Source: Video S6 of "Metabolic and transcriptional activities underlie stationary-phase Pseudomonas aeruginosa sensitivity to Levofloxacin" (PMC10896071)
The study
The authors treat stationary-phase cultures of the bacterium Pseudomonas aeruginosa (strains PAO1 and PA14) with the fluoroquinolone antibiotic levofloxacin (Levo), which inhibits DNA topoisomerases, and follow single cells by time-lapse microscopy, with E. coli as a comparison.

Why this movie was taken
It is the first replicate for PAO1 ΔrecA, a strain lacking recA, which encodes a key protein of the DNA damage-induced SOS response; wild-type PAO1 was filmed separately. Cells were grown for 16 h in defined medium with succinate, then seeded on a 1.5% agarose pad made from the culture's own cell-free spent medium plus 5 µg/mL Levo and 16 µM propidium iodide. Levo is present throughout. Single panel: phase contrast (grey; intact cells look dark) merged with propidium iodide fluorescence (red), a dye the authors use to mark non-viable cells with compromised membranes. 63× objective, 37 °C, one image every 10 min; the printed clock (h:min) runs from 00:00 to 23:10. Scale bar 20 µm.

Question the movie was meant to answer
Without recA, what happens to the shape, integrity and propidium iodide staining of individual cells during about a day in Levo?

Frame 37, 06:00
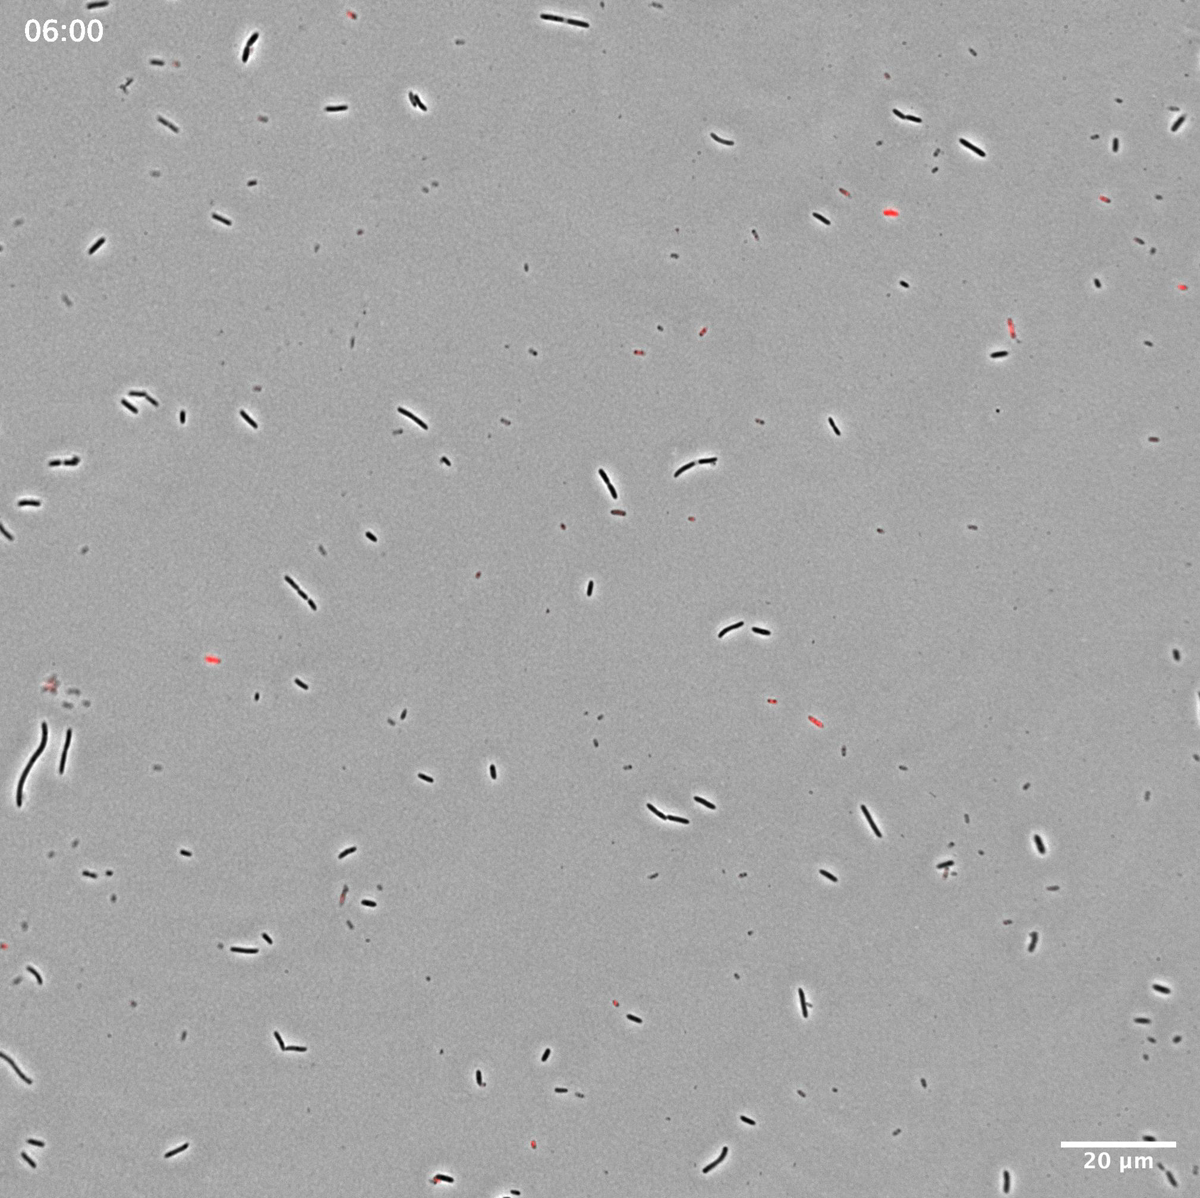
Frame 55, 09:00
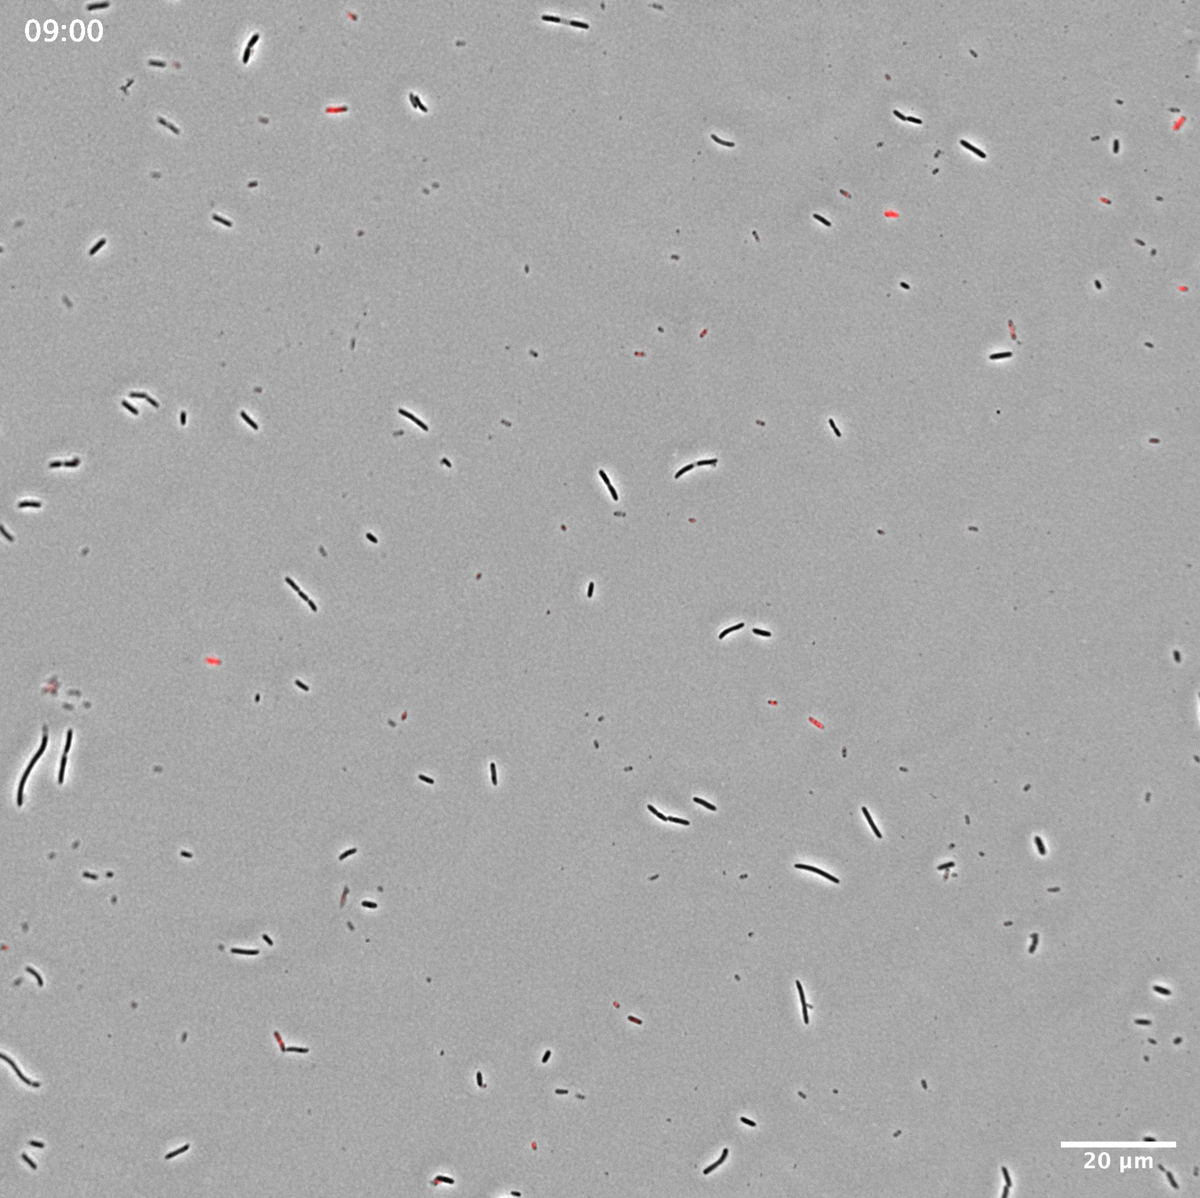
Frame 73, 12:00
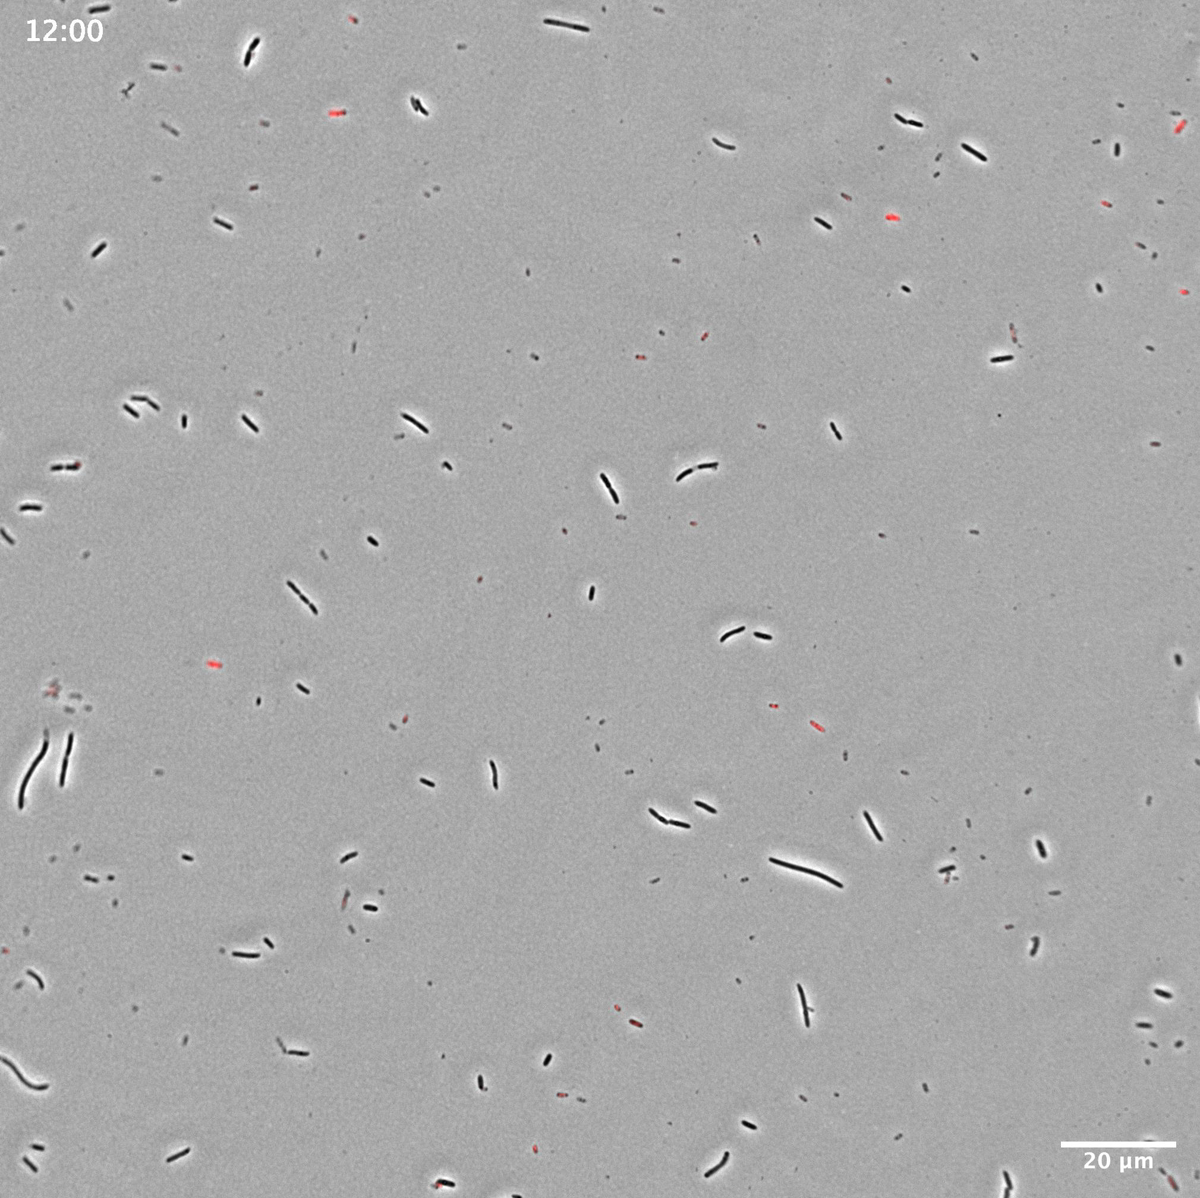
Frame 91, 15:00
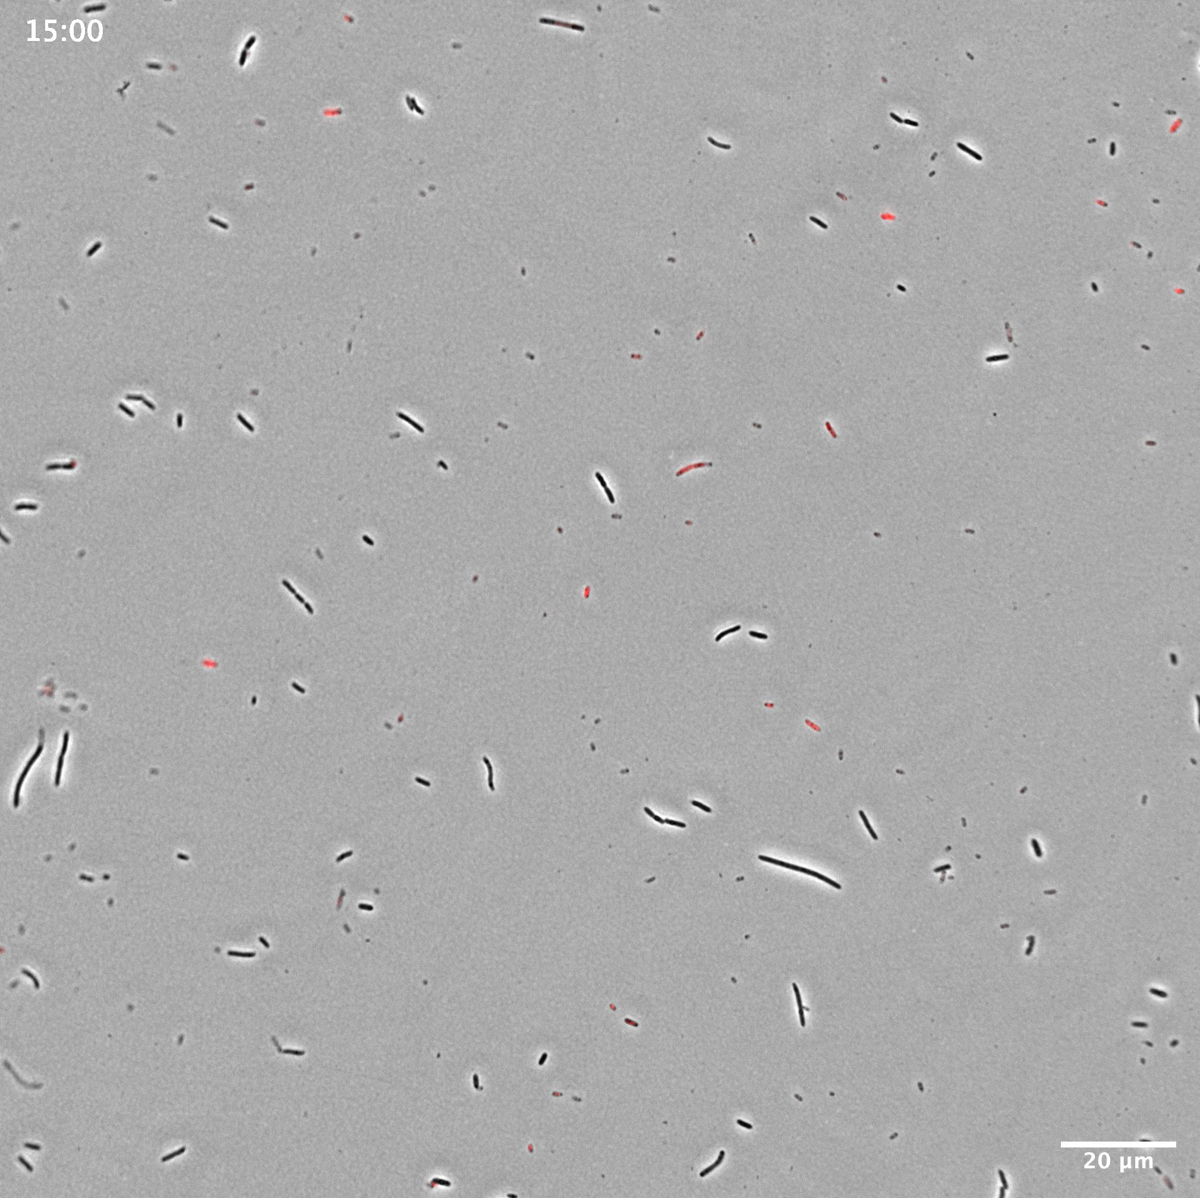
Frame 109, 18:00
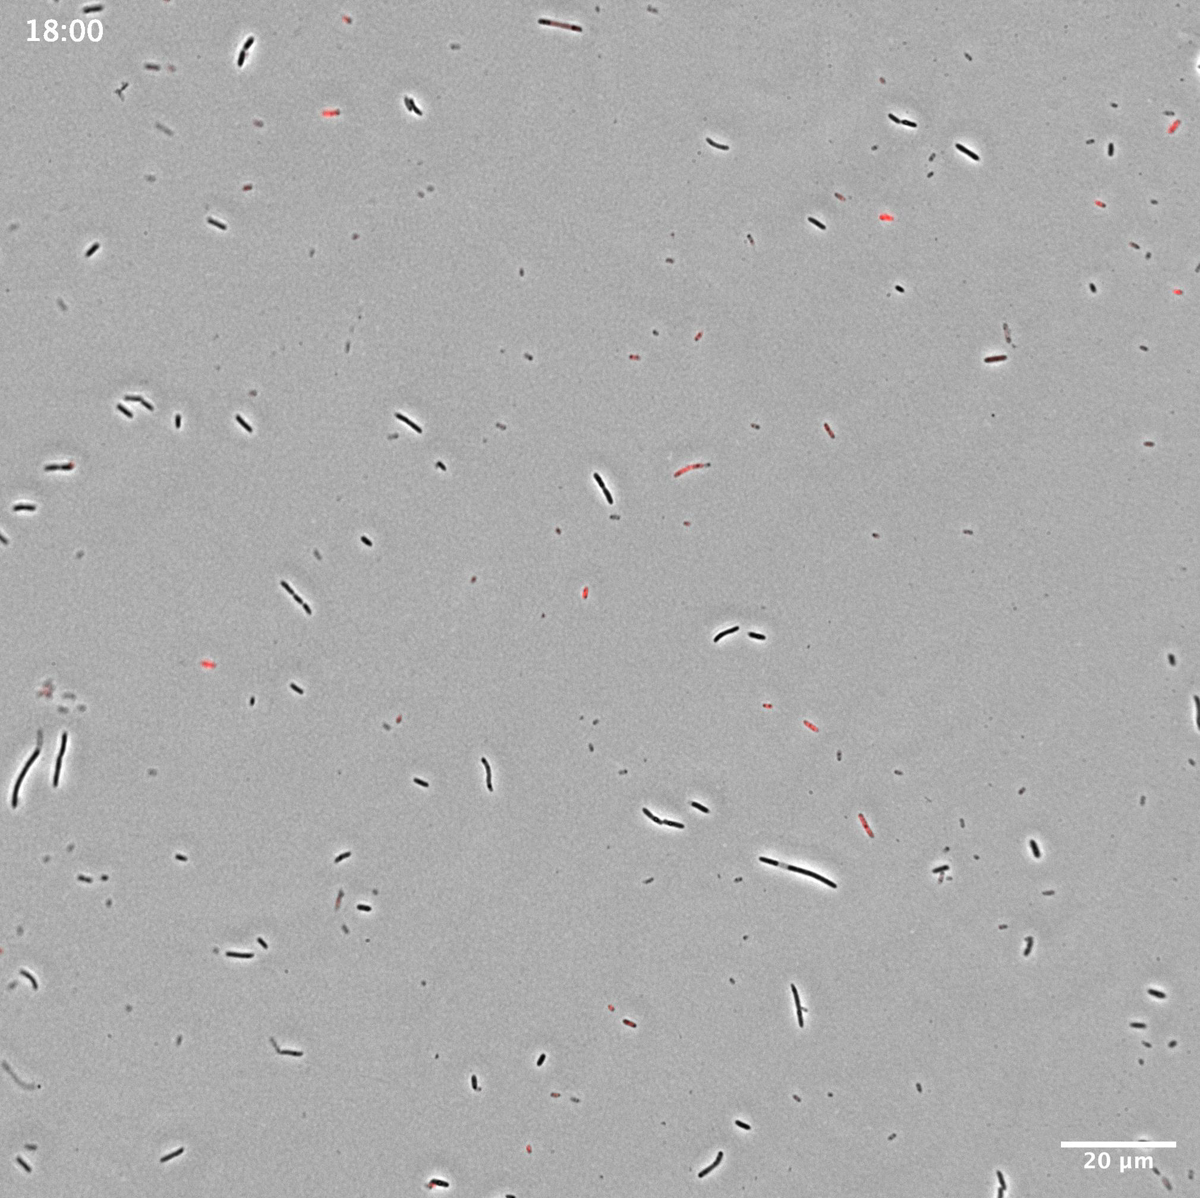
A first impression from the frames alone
A rod that barely grew for six hours then elongates about fivefold in levofloxacin without RecA. Seen: this cell is about 3 µm at 06:00, accelerates after 07:00, reaches 13-14 µm by 12:00 and about 15.5 µm by 15:00, stays unstained, and is still dye-excluding at 23:10. Most other rods had slowed by then. Inference: it may have left dormancy late, carried fewer trapped topoisomerases, taken up or exported the drug differently, carried a target mutation, or met a new nutrient source. Sustained envelope synthesis after hours of drug exposure, with no recombinational repair, is not explained by the background.

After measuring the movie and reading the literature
One bacterium grew late under an antibiotic
One Pseudomonas cell lacking the repair protein RecA grew slowly for almost seven hours in levofloxacin, then about four times faster into a 15 µm filament, and finally stopped while its contents broke into two parts without showing the death dye.

What cannot be tested comes first: there is no drug-free pad in these movies, so nothing here decides whether levofloxacin set the timing. What follows is one cell's behaviour and its place in the population.

The late acceleration is real. The rod was 1.6 µm at the start, lengthened from the first hour and had doubled to 3.4 µm by 6 h, so it was neither dormant nor barely growing. At about 6.7-7 h its rate rose from 0.09 to 0.39 per hour; it reached 8.3 µm at 9 h, 13.8 at 12 h and just over 15 µm near 14.5 h. The curve is smooth, with no merger or focus change.

The first reader missed its end. Soon after growth stopped, at 15:00-15:30, a phase-light gap opened and widened, leaving two dark pieces, the longer shrinking from 10.1 to 8.6 µm. No propidium iodide signal appeared, but dye exclusion is not proof of health, and viability is unknown.

How unusual is it? It had the latest half-elongation time of 51 growing tracks in this movie (9.2 h against a median of 1.8 h). It is also the only one of 339 growing tracks in five movies to grow at 0.3/h or more from 6 h onwards. Counts against uniqueness: 10 of the 49 other growers here reached the same rate or more, nearly all in the first two hours; another filament was as long; and half-times of 5 h or later were found in 4/41 smooth tracks of the ΔrecA replicate and in 33/110 and 12/36 of the wild-type PAO1 movies. Some wild-type cells switch by a larger ratio, from nearly no growth. Late elongation therefore does not depend on losing RecA; this cell differs in being both late and fast.

The simplest account is the known spread of outgrowth times after stationary phase (PMC8858994). It fits imperfectly, because this cell grew slowly rather than waiting, and a delayed release from drug action inside the cell remains possible. A resistant mutant is unlikely: it never divided and then stopped. A field-wide nutrient pulse or drug loss is unlikely: growing tracks fell from 6/85 to 2/84 between 6 and 7 h.

The source paper says ΔrecA cells still lengthen and shows filaments, but quantified only survival classes at 0, 1, 3, 5, 7 and 24 h. I found no growth curves; the reviewer file was not read. This is one well-measured example of a known kind, with its cause untested.

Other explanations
1. Delayed relief of drug action in this cell (fewer trapped topoisomerases, no break, efflux, transcription recovering): fits slow growth followed by an abrupt fourfold switch better than a pure lag does. Against: no DNA, drug or survival readout; it stops and splits internally. About 25%.
2. New local nutrient or drug loss: field-wide version is against the data, since growers fall from 6/85 to 2/84 between 6 and 7 h; no lysis seen beside it; a very local source is untested. About 7%.
3. Resistant mutant: no division and growth stops near 14.5 h, which speaks against it; not sequenced. About 2%.
4. Artefact (focus, merger, tracking): smooth, isolated, checked at full resolution. About 2%.
5. Swelling rather than growth: more than ninefold lengthening with width not visibly increasing (by eye only; width was not measured). About 2%. Unlisted: 2%.

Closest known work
Nearest opened: PMC8858994 (passages): E. coli leaving stationary phase divides into immediate, delayed and non-growing cells; cites single-cell lags with a tail from 1 h to more than 15 h. Same: a minority starts fast growth late. Differs: fresh medium, no drug, E. coli, delay mostly without growth.
PMC10896071 (source, opened): RecA-independent lengthening in Levo, without per-cell timing.
PMC12838390 (opened, passages): same lab; P. aeruginosa Levo persisters mostly avoid double-strand breaks, and those with breaks leave lag later. Differs: recovery after drug removal.
Search abstracts only, not opened: PMC6414640 (E. coli ofloxacin persisters filament after treatment), PMC6888817 (muropeptides speed growth resumption, also in P. aeruginosa).
PMC12413089: search abstract only; opening was refused at the call limit.
Left as new: one measured slow-then-fast elongation curve in a ΔrecA P. aeruginosa cell with the drug present.

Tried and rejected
My earlier draft said that no cell elsewhere switched as sharply and that wild-type accelerations were 1.6- to 2.6-fold; my own table contradicts this (S2 (109,314) 0.02 to 0.24/h; S1 (1046,390) 0.01 to 0.23/h; S1 (389,911) 0.03 to 0.21/h), so the claim is narrowed to late start plus high rate. Limits: tracks touching the edge or starting after frame 4 were dropped, segmentation thresholds differed (45 here, 60 elsewhere), and most automatic hits were not inspected. S8 (1162,229) is an out-of-focus edge cell that steps from 1.5 to 2.7 µm at 12-13 h: ambiguous. S7 (117,322) abuts dead cells and its outline jumps. Main hits (293,1040) and (65,453) are tracking errors. First segmentation returned nothing; one crop missed the cell. The red-channel view includes the phase image, so R-G was used instead. The final requests for the reviewer file and PMC12413089 were refused at the call limit.

